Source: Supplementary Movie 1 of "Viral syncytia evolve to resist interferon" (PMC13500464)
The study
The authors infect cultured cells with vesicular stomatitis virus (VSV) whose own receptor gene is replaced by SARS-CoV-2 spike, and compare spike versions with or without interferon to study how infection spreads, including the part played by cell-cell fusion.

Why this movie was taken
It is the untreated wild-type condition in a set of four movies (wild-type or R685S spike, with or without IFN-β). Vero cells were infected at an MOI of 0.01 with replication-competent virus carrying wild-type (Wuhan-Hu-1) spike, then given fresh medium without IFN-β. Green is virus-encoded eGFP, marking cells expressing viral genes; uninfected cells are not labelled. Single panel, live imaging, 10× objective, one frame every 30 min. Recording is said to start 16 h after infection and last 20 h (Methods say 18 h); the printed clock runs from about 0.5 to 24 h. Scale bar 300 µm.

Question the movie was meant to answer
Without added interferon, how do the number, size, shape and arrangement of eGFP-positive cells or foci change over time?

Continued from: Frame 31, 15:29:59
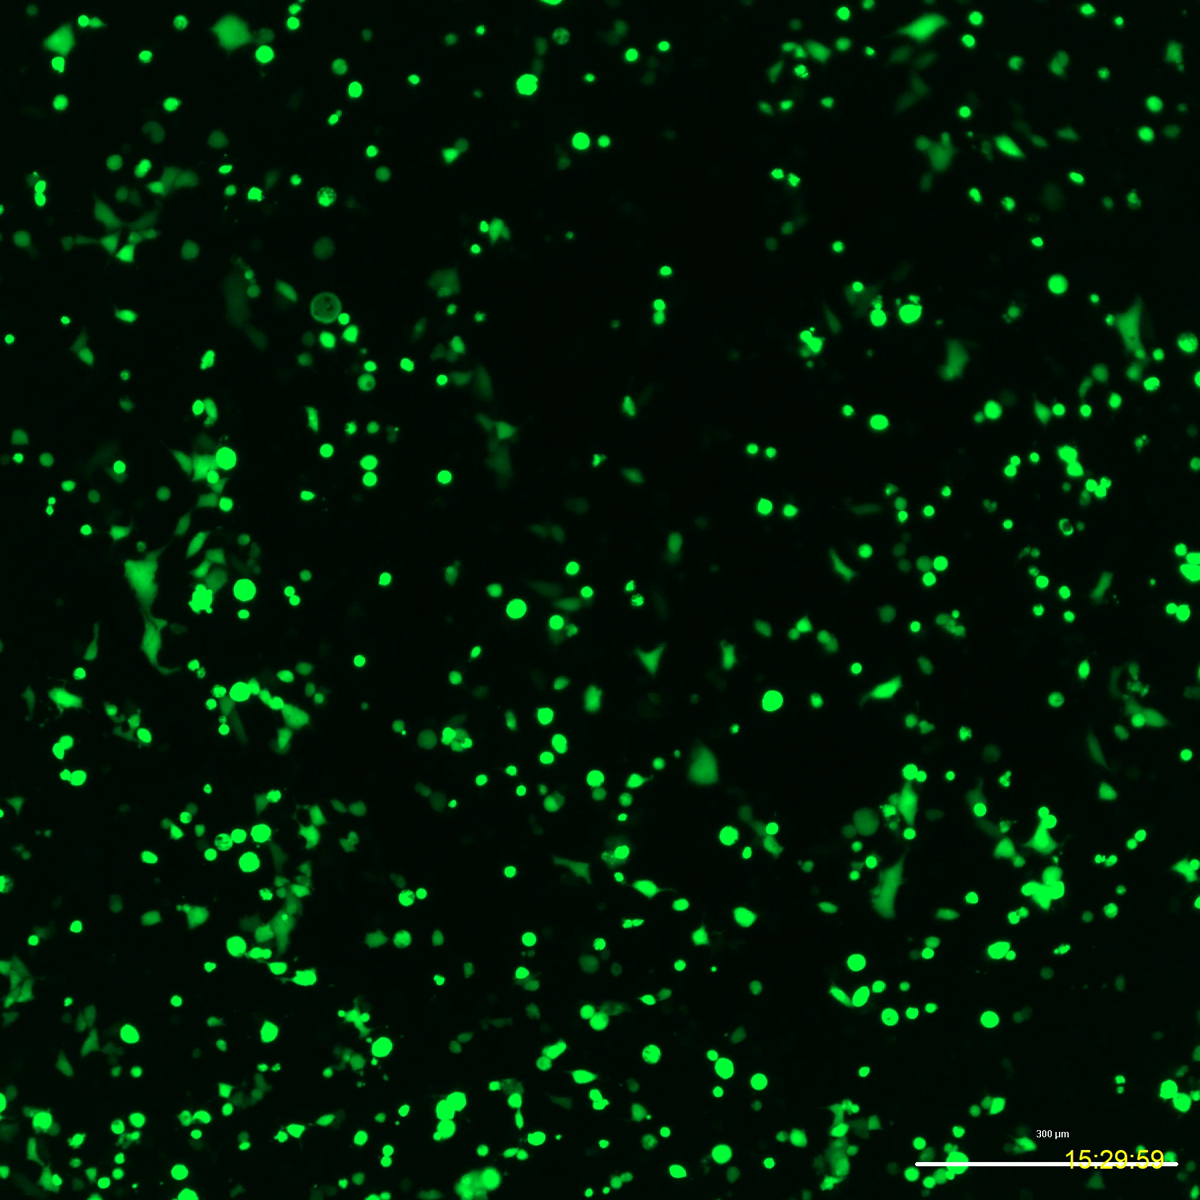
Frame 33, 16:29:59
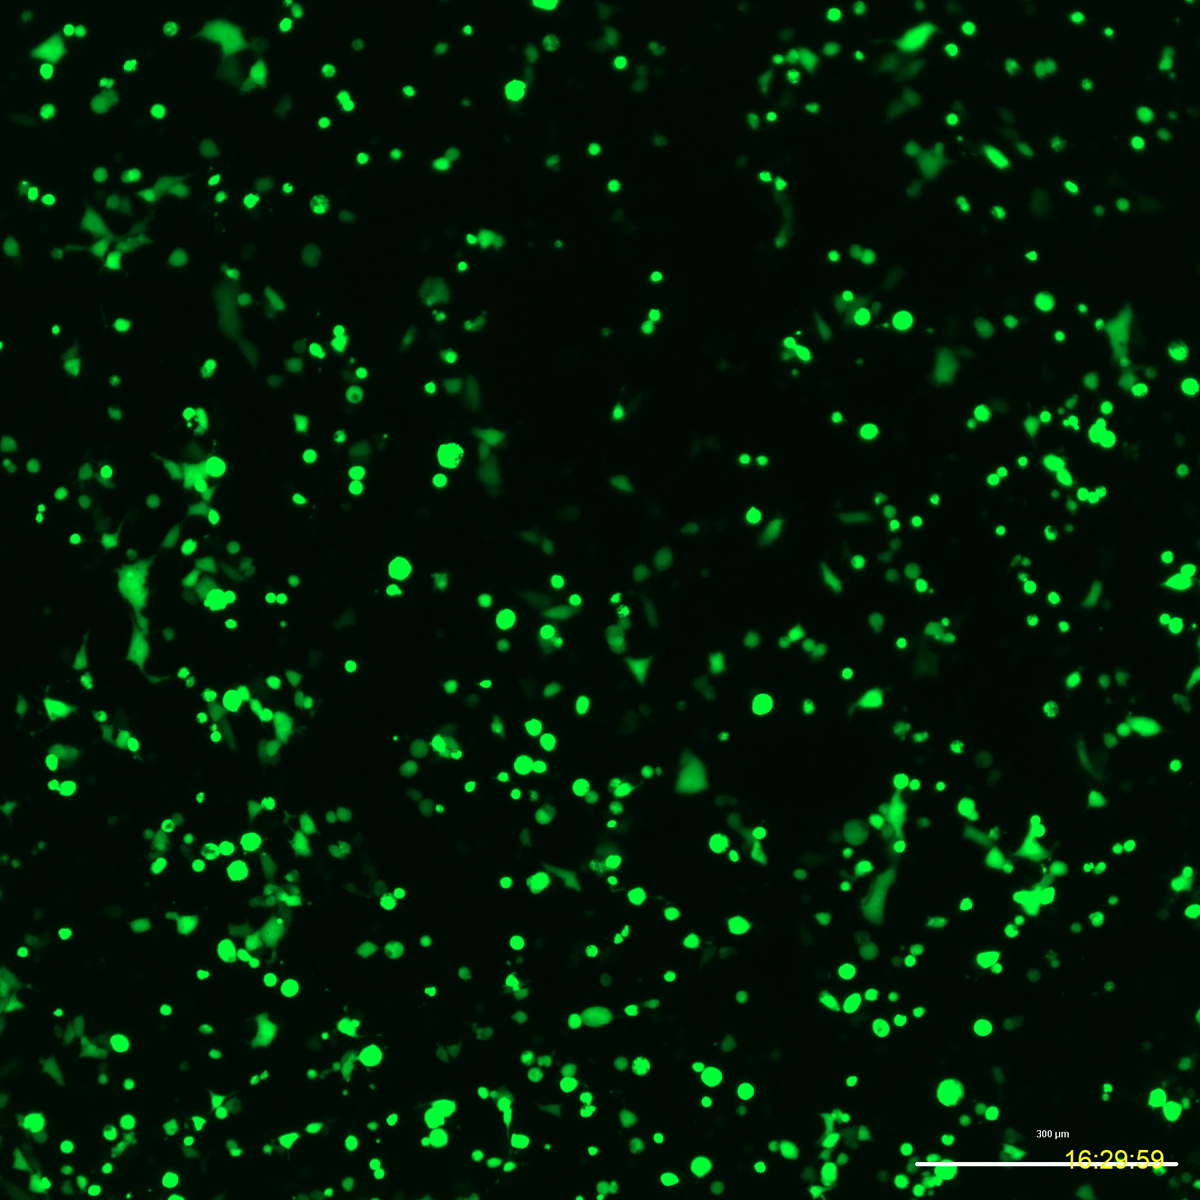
Infection is still replacing cells rather than forming a front: over this hour, losses roughly match new recruits. Near a bright cluster left of centre, several dim, rounded cells have become eGFP-positive, fitting local transmission. A curved cell at upper centre-right brightened steadily, as expected of accumulating viral protein.

Death clears cells quickly. The hollow, ring-like cell at upper left vanished within half an hour, consistent with lysis or detachment, and the net-like cell near the right edge largely cleared.

The drifting-cell interpretation gains support: the large ball beside the branched left body was probably the one seen progressively farther right, about 90 µm per half hour, while that body stayed attached. Such cells could carry infection to distant ground.

At lower centre, two bright balls gave way to one broad, dimmer body within half an hour. Re-spreading or fusion could explain it, but without nuclear labels neither is secure. The persistent broad body below centre remains spread.

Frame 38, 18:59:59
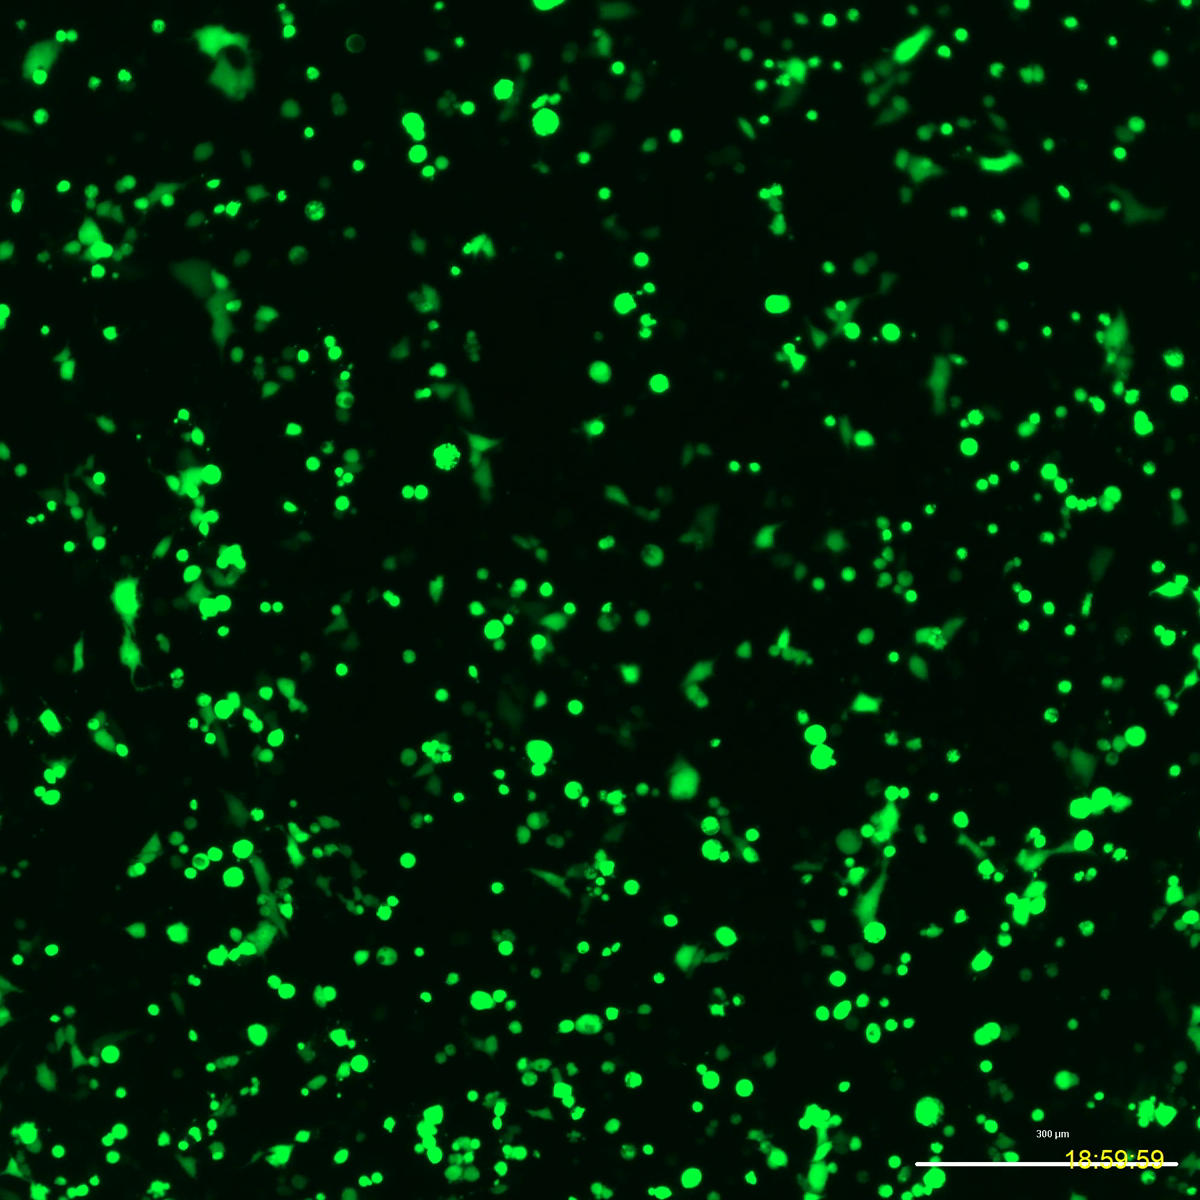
Infection continues to recruit and kill cells without forming a front, and this interval adds a second good candidate for fusion. On the right, a narrow, curved infected cell gave way within half an hour to a much broader, dim body, with little change in total eGFP, which then persisted and slowly brightened. This fits eGFP spilling into unlabelled neighbours, followed by continued viral expression, though flattening or a neighbouring new infection is still possible. At upper left, the faint elongated body gained a broad, dim extension, another possible small fusion.

Rounded infected cells may be merging too. Left of centre, two bright balls about 17 µm across came into contact and within half an hour were replaced by one larger, lumpy mass that slowly smoothed. Spike on both surfaces could fuse them, although a loose clump lodging there would look similar.

New recruits include a dim body right of centre and a spread cell at far upper right. Longer-lived bodies are contracting: the upper-left web retracted into a compact, bright cluster, and the left body narrowed into two thick lobes joined by a waist. Cytopathic change probably contributes, but contraction alone does not show that these cells are dying. A large ball left of centre became knobbly, consistent with blebbing. Other bright balls arrived abruptly in dark ground, and one clump came and went within an hour, so they are probably loose, detached cells rather than foci.

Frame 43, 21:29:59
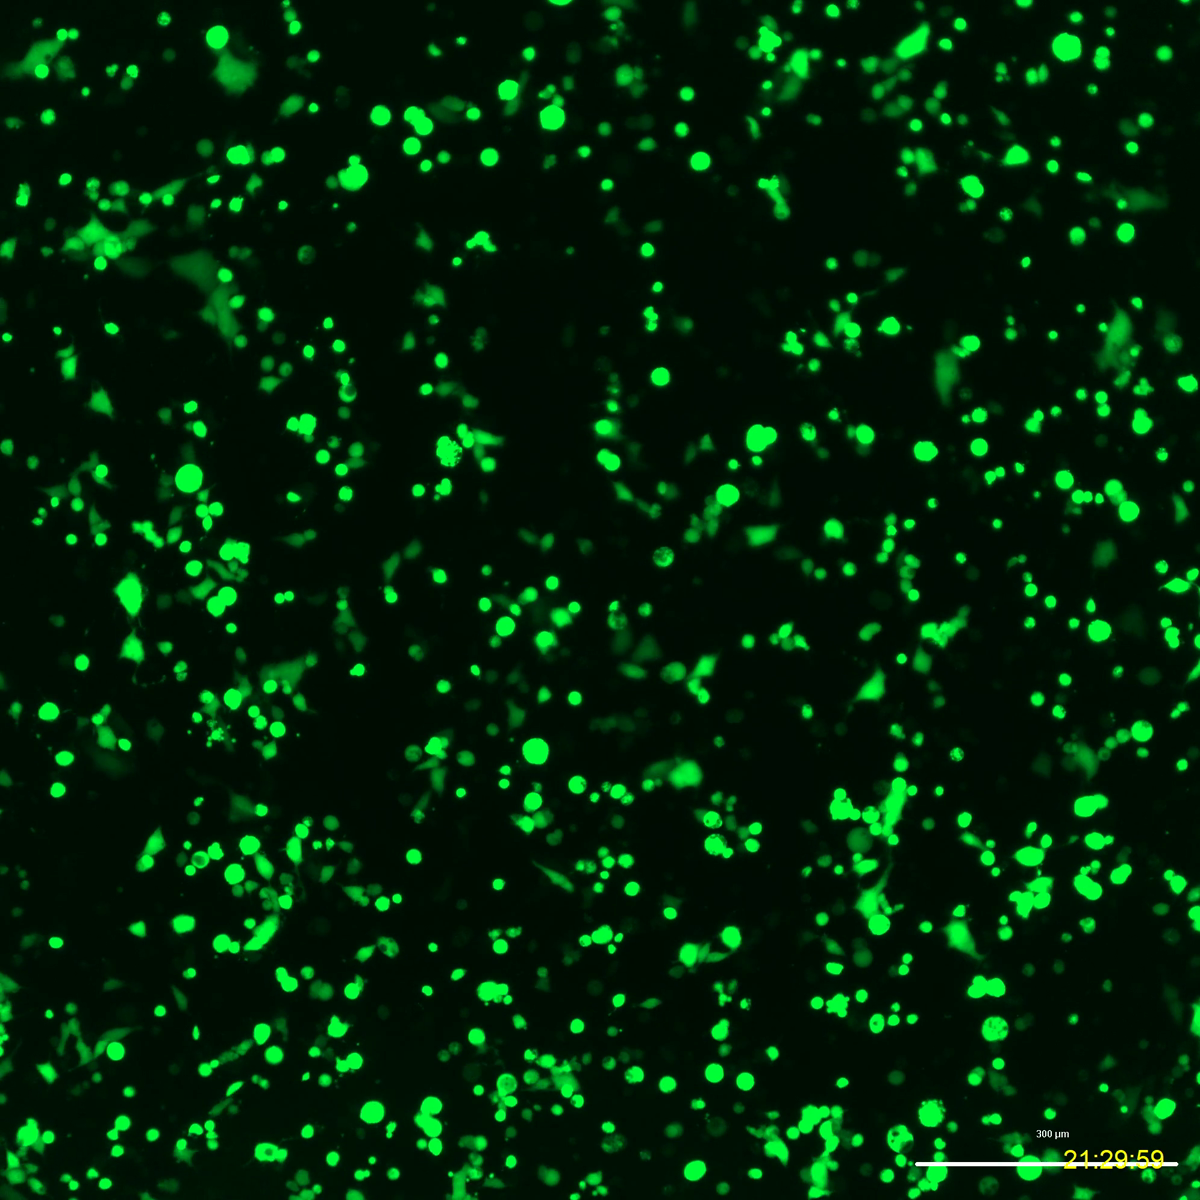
Infection is still seeding scattered cells faster than death clears them, so the eGFP-positive count rises by about a sixth, still with no front, and the ground above centre remains sparse.

At left, a giant infected ball formed in view. The branched body there, with a bright ball attached, contracted; body and ball became one oval within half an hour, and the oval rounded into a single smooth ball about 30 µm across, against 12-13 µm for most round cells. Collapse of a small syncytium, or fusion of the body with the ball, would explain this, although two cells pressed together could also look smooth when so bright.

At lower right, a broad, dim body appeared within half an hour where only small cells had been, then brightened and became more compact. Fusion with unlabelled neighbours followed by continued viral expression would explain it, but so would one infected cell flattening. A similar faint body lit up left of centre.

Death continues alongside: the cell with a long process at lower right collapsed into round balls within an hour. The pair of balls right of centre disappeared one after the other; one may have lodged as the knobbly clump that appeared nearby. The upper-left web, by contrast, is still spread, with short arms among newly dim neighbours.

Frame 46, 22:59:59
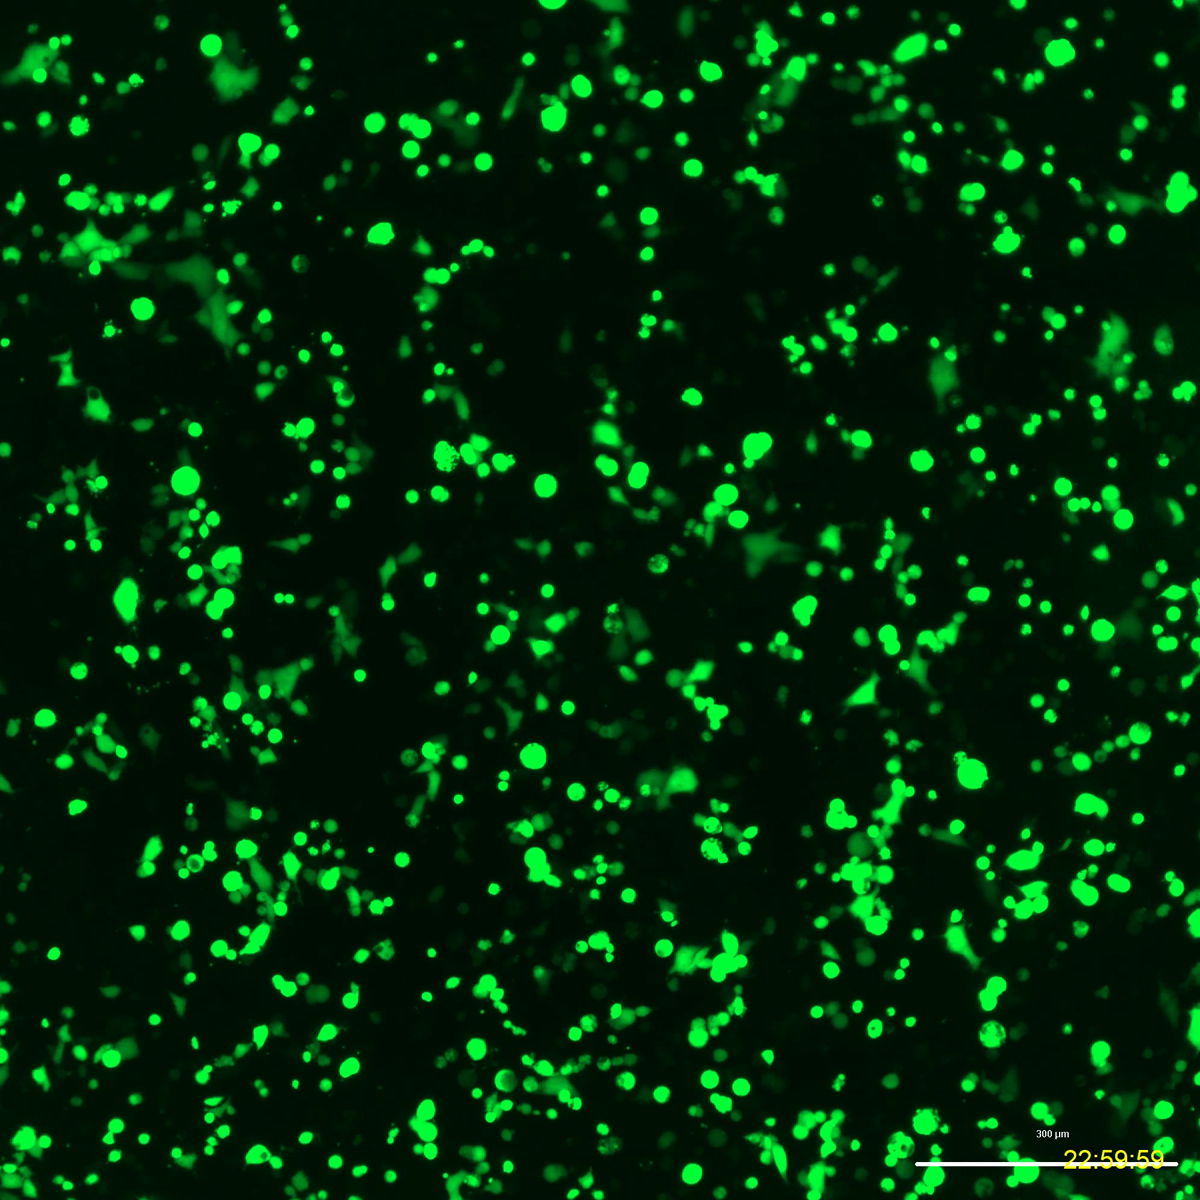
Infection still spreads as scattered recruits against steady cell loss, and this interval adds one of the better candidates for fusion. Right of centre, a bright, compact infected cell stayed unchanged for half an hour, then gave way within the next to a broader, dimmer, star-shaped body that has persisted. This is what eGFP spilling into unlabelled neighbours would look like; rapid flattening remains possible.

Most bright clustering here has another cause. At lower centre, a clump of round cells appeared beside a spread body within half an hour and stayed, so loose infected cells probably lodged there, though local rounding may contribute. To its right, the spread cell in the vertical cluster lost its long process as round, partly vacuolated cells accumulated around it. Foci can therefore grow by rounding and aggregation as well as by fusion or local infection.

The left body's lower lobe has shrunk to a ball while its upper lobe persists, so cytopathic collapse continues.

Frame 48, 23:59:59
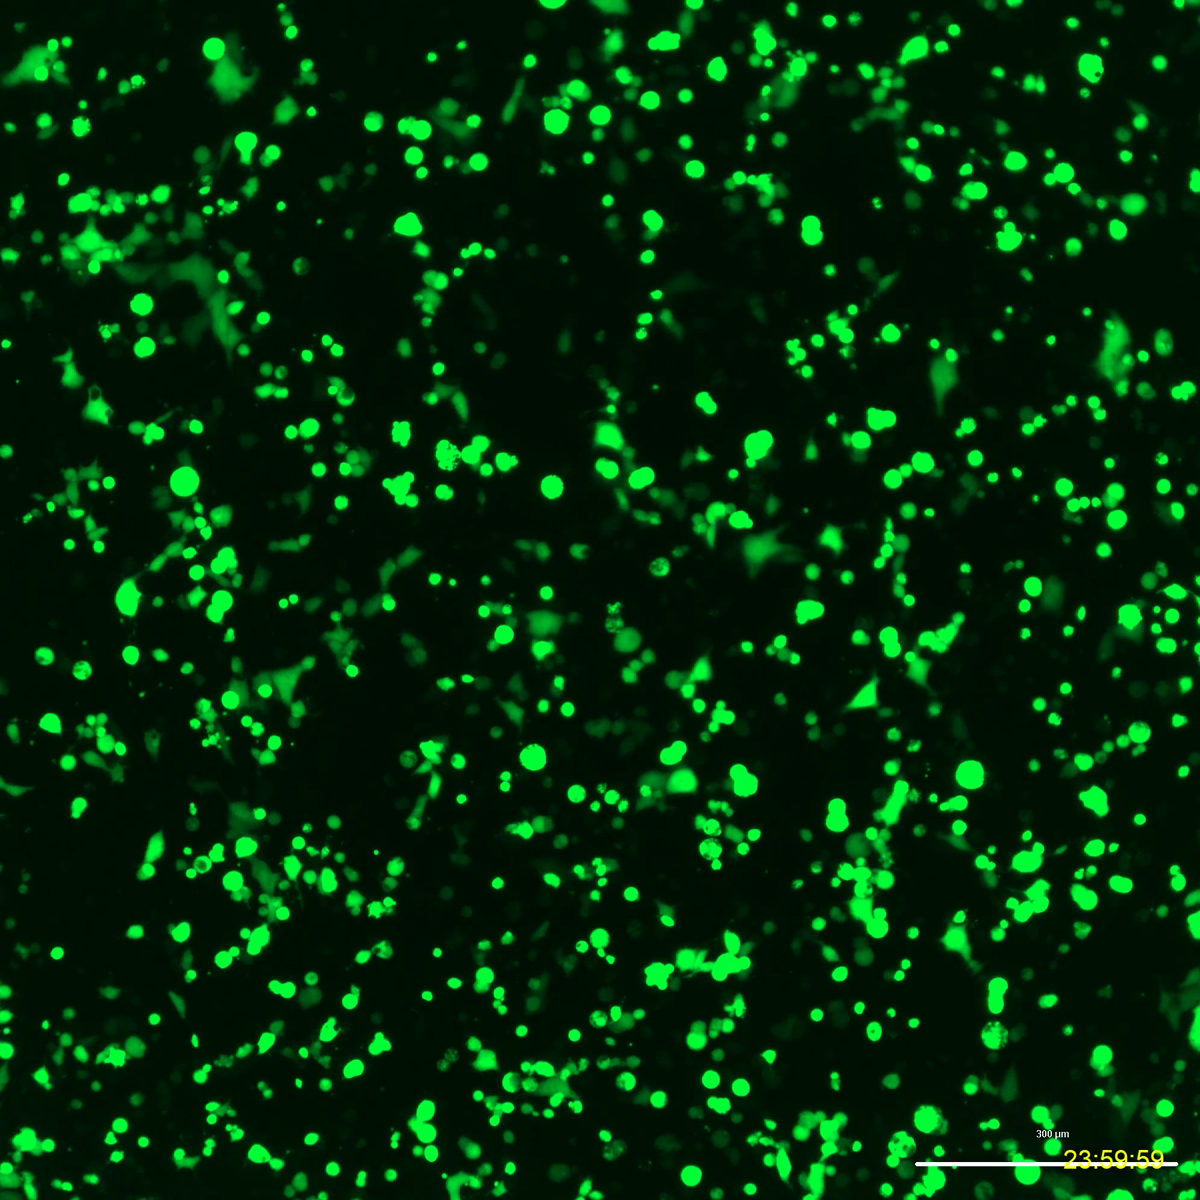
Infection remains scattered as the recording nears its end: new cells are still being recruited, including a faint, elongated cell at the edge of the sparse ground above centre, barely detectable an hour earlier, and another beside the persistent left body.

Just left of centre, another fusion candidate appears, and a closer look suggests where the eGFP went. A small, bright infected cell lay beside a very faint, broad body for at least an hour; within the last half hour the two gave way to one body of intermediate brightness filling both places, with total eGFP nearly unchanged. This is what a bright cell would do on fusing with a barely labelled neighbour, although flattening over it is possible. The star-shaped body right of centre persists and has brightened slightly, so it is probably still making viral protein rather than dying.

At upper right, by contrast, a dim, long-armed cell contracted into a brighter oval within half an hour, consistent with cytopathic rounding. Knobbly clumps and paired bright balls appeared abruptly in several places, so drifting infected cells are probably adding to the apparent foci. Without added interferon, infected cells have become roughly three times as numerous over the movie, but any syncytia remain small and no front has formed.

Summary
Vero cells host a VSV that enters through SARS-CoV-2 spike, and eGFP reports viral gene expression. Infection can spread through released virions or by spike-driven fusion with ACE2-bearing neighbours. At 0.5 h on the clock, a few hundred infected cells were already scattered, many of them spread. Until about 3.5 h, cytopathic loss roughly matched recruitment. From then on, new dim, spread cells outpaced loss, later reaching sparser ground, and round bright cells became increasingly common. The count of infected cells roughly tripled by 24 h.

Many infected cells brightened, rounded, then blebbed, vacuolated or disappeared. VSV matrix protein, which on its own causes rounding and detachment [PMC4474437], probably contributes. Loose infected cells and clumps drifted and sometimes lodged. At about 2, 10.5, 17, 22.5 and 24 h, compact or narrow cells gave way to broader, dimmer bodies, in several cases with little change in total eGFP, as expected if fusion diluted it. Some bodies later brightened, so they were probably still making viral protein. No advancing front formed.

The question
Without added interferon, eGFP-positive cells became more numerous and more closely spaced, but stayed scattered among small, irregular clusters (compare 0.5, 9.5, 15.5, 21.5 and 24 h). Shape shifted from a mix of spread and round cells to mostly round ones, with a minority of broad or branched bodies. Most foci remained small, but connected signals larger than 1,500 µm² rose from 1 to 30 and came to hold about a quarter of the infected area. The largest at upper left exceeded 200 µm by 24 h, but may be several touching cells.

The movie answers number and arrangement clearly, but the cause of the larger foci only partly, because without nuclear or membrane markers fusion, flattening, aggregation and local infection cannot be separated. The companion movies help. With R685S spike, which alters the furin site, and no interferon, a similar final number of infected cells left only about 5% of the infected area in such large signals, so crowding alone does not explain them. With wild-type spike and IFN-β, infected cells were far fewer but broad, branched bodies held about half of the infected area. Other VSV-spike work likewise found syncytia with Wuhan spike and none without the furin site [PMC12691665].

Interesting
Giant infected balls: late in the movie five to seven smooth balls per frame measured 26-33 µm, against 12-13 µm for ordinary ones and about 23 µm for the largest at 0.5 h. One formed in view at left near 20.5 h, as a branched body and an attached ball became one. None reached 26 µm in the sampled frames of the R685S movie without interferon, so many are probably rounded syncytia. Confidence is moderate, because saturation or tight aggregates could enlarge them. Nuclear counts and confocal volumes would test this.

Unequal survival: some broad bodies lasted many hours. The one at left arose at about 2 h, and its upper lobe was still present at 24 h, while other infected cells collapsed within an hour. Syncytia are known elsewhere to die early, so later infection of some of their cells, or new neighbours fusing in, might explain the difference. Persistence is fairly secure, its cause is not. Tracking nuclei, infection time and a caspase reporter would separate these.

Drifting infected cells: lodged cells enlarge apparent foci and might seed distant infection. Drift and lodging are likely, but seeding is a guess. Viscous overlay, with a virion-spread control, and transfer of washed, infected round cells onto fresh Vero cells, with and without spike-neutralising antibody, would test it.

